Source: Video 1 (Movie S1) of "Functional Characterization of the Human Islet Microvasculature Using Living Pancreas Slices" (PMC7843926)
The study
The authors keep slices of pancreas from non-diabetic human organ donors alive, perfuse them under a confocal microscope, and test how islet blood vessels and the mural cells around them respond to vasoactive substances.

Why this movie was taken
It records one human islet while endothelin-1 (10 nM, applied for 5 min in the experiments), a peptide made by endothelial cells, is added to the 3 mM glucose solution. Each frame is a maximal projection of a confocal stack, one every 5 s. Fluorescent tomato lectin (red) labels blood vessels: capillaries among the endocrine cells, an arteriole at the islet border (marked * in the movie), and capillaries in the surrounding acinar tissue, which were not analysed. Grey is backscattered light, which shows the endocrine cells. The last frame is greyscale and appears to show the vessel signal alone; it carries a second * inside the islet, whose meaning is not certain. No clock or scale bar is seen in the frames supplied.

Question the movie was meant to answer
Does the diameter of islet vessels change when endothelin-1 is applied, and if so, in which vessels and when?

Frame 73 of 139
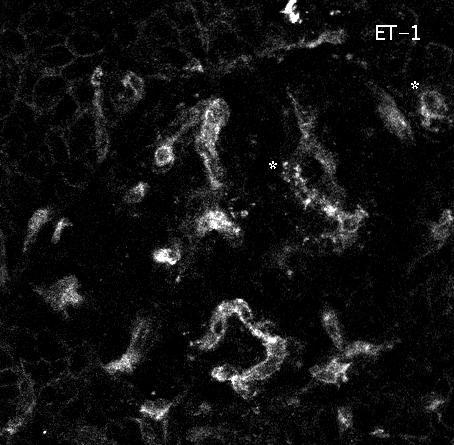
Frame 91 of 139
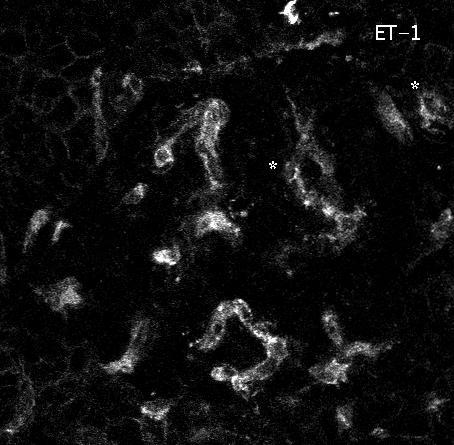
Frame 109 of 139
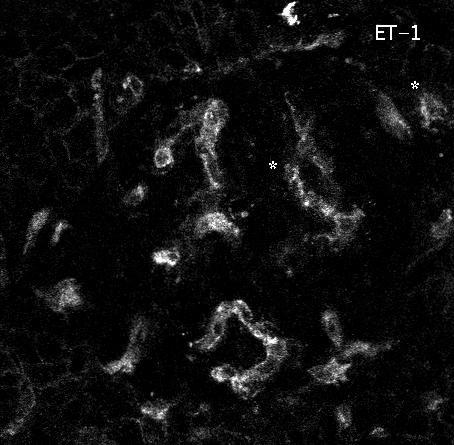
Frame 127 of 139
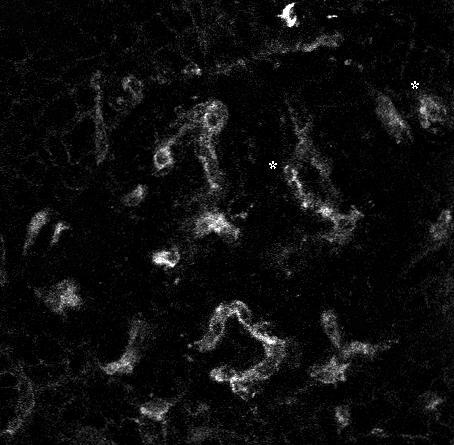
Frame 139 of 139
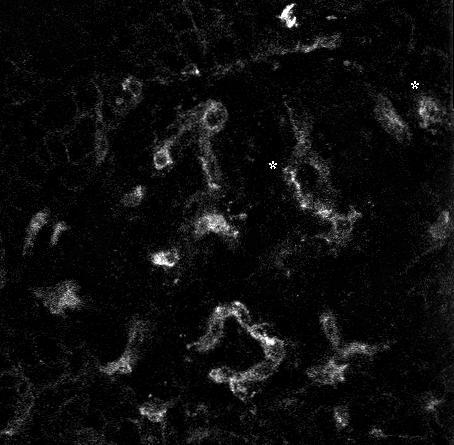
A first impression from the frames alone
One capillary segment nearly halves its wall spacing while neighbours in the same islet stay unchanged. Seen: the two rows of lectin-bright spots are steady through baseline and the first 2.5 min of ET-1. They then converge from about frames 73-76 and level off near 44% closer, while the loop keeps its width and opening. The plateau comes while the slice is still sliding, so drift alone is a poor explanation. Known: pericytes are discontinuous and ET-1 acts mainly through ETA receptors. Inference: contractile competence is patchy at the scale of single capillary segments, so ET-1 could redirect flow between groups of endocrine cells instead of shutting the islet down evenly.

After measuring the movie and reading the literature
Endothelin narrows one islet capillary stretch, as reported
In this one living human islet, a short stretch of capillary narrows by about 40% a few minutes after the vessel-constricting peptide endothelin-1 arrives while three other capillaries measured the same way keep their width, which is what the authors themselves report and mark with an asterisk.

The decisive tests cannot be run from these files: there is no 3D stack, vehicle run, receptor blocker, mural-cell stain or second ET-1 movie. What follows is one segment in one islet.

A short stretch of capillary narrows after endothelin-1 (ET-1) is added, much as the first reader described. Its two bright walls stand steady through the baseline and the first two and a half minutes of ET-1. They begin to approach at about frames 73-79 and end 35-42% closer on 4 of 4 overlapping lines. The change is fast until about frame 91 and then creeps on. It covers the upper part of the limb; lower down it is absent or unclear.

Three of three other two-walled capillaries, measured the same way, stay within 3%. Some readings go the other way: one of two lines on the adjoining ring falls to 0.89, one edge pair on the loop ends at 0.93, some outer widths dip to 0.86-0.94, and the far limb becomes too dim to judge. The arteriole narrows later, on the single usable line. So 'neighbours unchanged' holds for the three best-measured capillaries, not for every vessel.

Fading affects eight of eight regions alike, and sideways drift was removed, so neither explains the narrowing. Tilt of this limb out of the imaged depth keeps about 15%.

Local active constriction is the best reading. The tissue around the segment shrinks by about 4% from the same minutes, against 0.3-1.3% elsewhere in the islet. That is too little to bring the walls together passively, and would fit a vessel pulling on its surroundings; but a control area in the exocrine tissue reaches 1.9%, so this stays a weak lead. That ET-1 is the trigger, and that mural cells do the work, is inferred. Redirected blood flow is untested, and uneven ET-1 arrival could imitate patchy contractility.

The finding is already the authors' own. The movie legend says ET-1 constricts a small portion of the capillary network and that the asterisk marks the responding vessel. Figure 3D plots a capillary narrowing from this islet, Figure 3B gives 15-20% responsive vessels, and the text says capillaries constrict before the arteriole and proposes pericytes as local gates. In kidney slices, 10 nM ET-1 narrows capillaries 10.3% at pericyte sites and 2.4% elsewhere. New here are only the measured null in three neighbours and the hint of local tissue shrinkage. It is a confirmed but already published result.

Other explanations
1) Tilt, rotation or loss of depth of this limb (about 0.15). For: a projection; far limb dims; hairpin top changes look late; the area around it deforms. Against: hairpin change comes ~40 frames later; 3 of 3 other capillaries keep spacing. Not excluded without stacks. 2) Passive compaction of local tissue (about 0.05). For: local area shrinks ~4%. Against: that is far below the 35-42% loss. 3) Fading or display (below 0.03): 8 of 8 regions fade alike, and fitted peak positions do not depend on absolute brightness. 4) Spontaneous or imaging-induced change rather than ET-1 (about 0.05): no vehicle run; the flat period before onset argues mildly against. 5) Uneven ET-1 arrival: would give the same narrowing but not patchy contractility; untested.

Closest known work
PMC7843926 (source, opened): same islet, vessel and conclusion; left as new here only the vessel-by-vessel null and the local shrinkage. PMC5166522 (nearest other paper, opened): 10 nM ET-1 in live kidney slices narrows vasa recta 10.3% at pericyte sites and 2.4% at non-pericyte sites; same patchiness, other organ, smaller size, pericytes identified. PMC9259887 (opened): light-activated mouse islet pericytes cut capillary diameter ~7% and flow ~50%; no ET-1. PMC8417582 (search summary only): ET-1 contracts cultured human brain pericytes through ETA. PMC5876933 and PMC9490358 could not be opened.

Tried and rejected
Half-maximum widths jump between spots on the responding limb. Arteriole lines art2 and art3 gave unstable peaks. Patch phase correlation jumped near the ring at x~350; windowed correlation replaced it after a script error. Displacement relative to the left side was biased by that reference, so a translation-free measure was run. Fading, saturation and repeated frames do not explain the narrowing. One search for tissue displacement by capillary constriction returned nothing on it among its titles and openings.

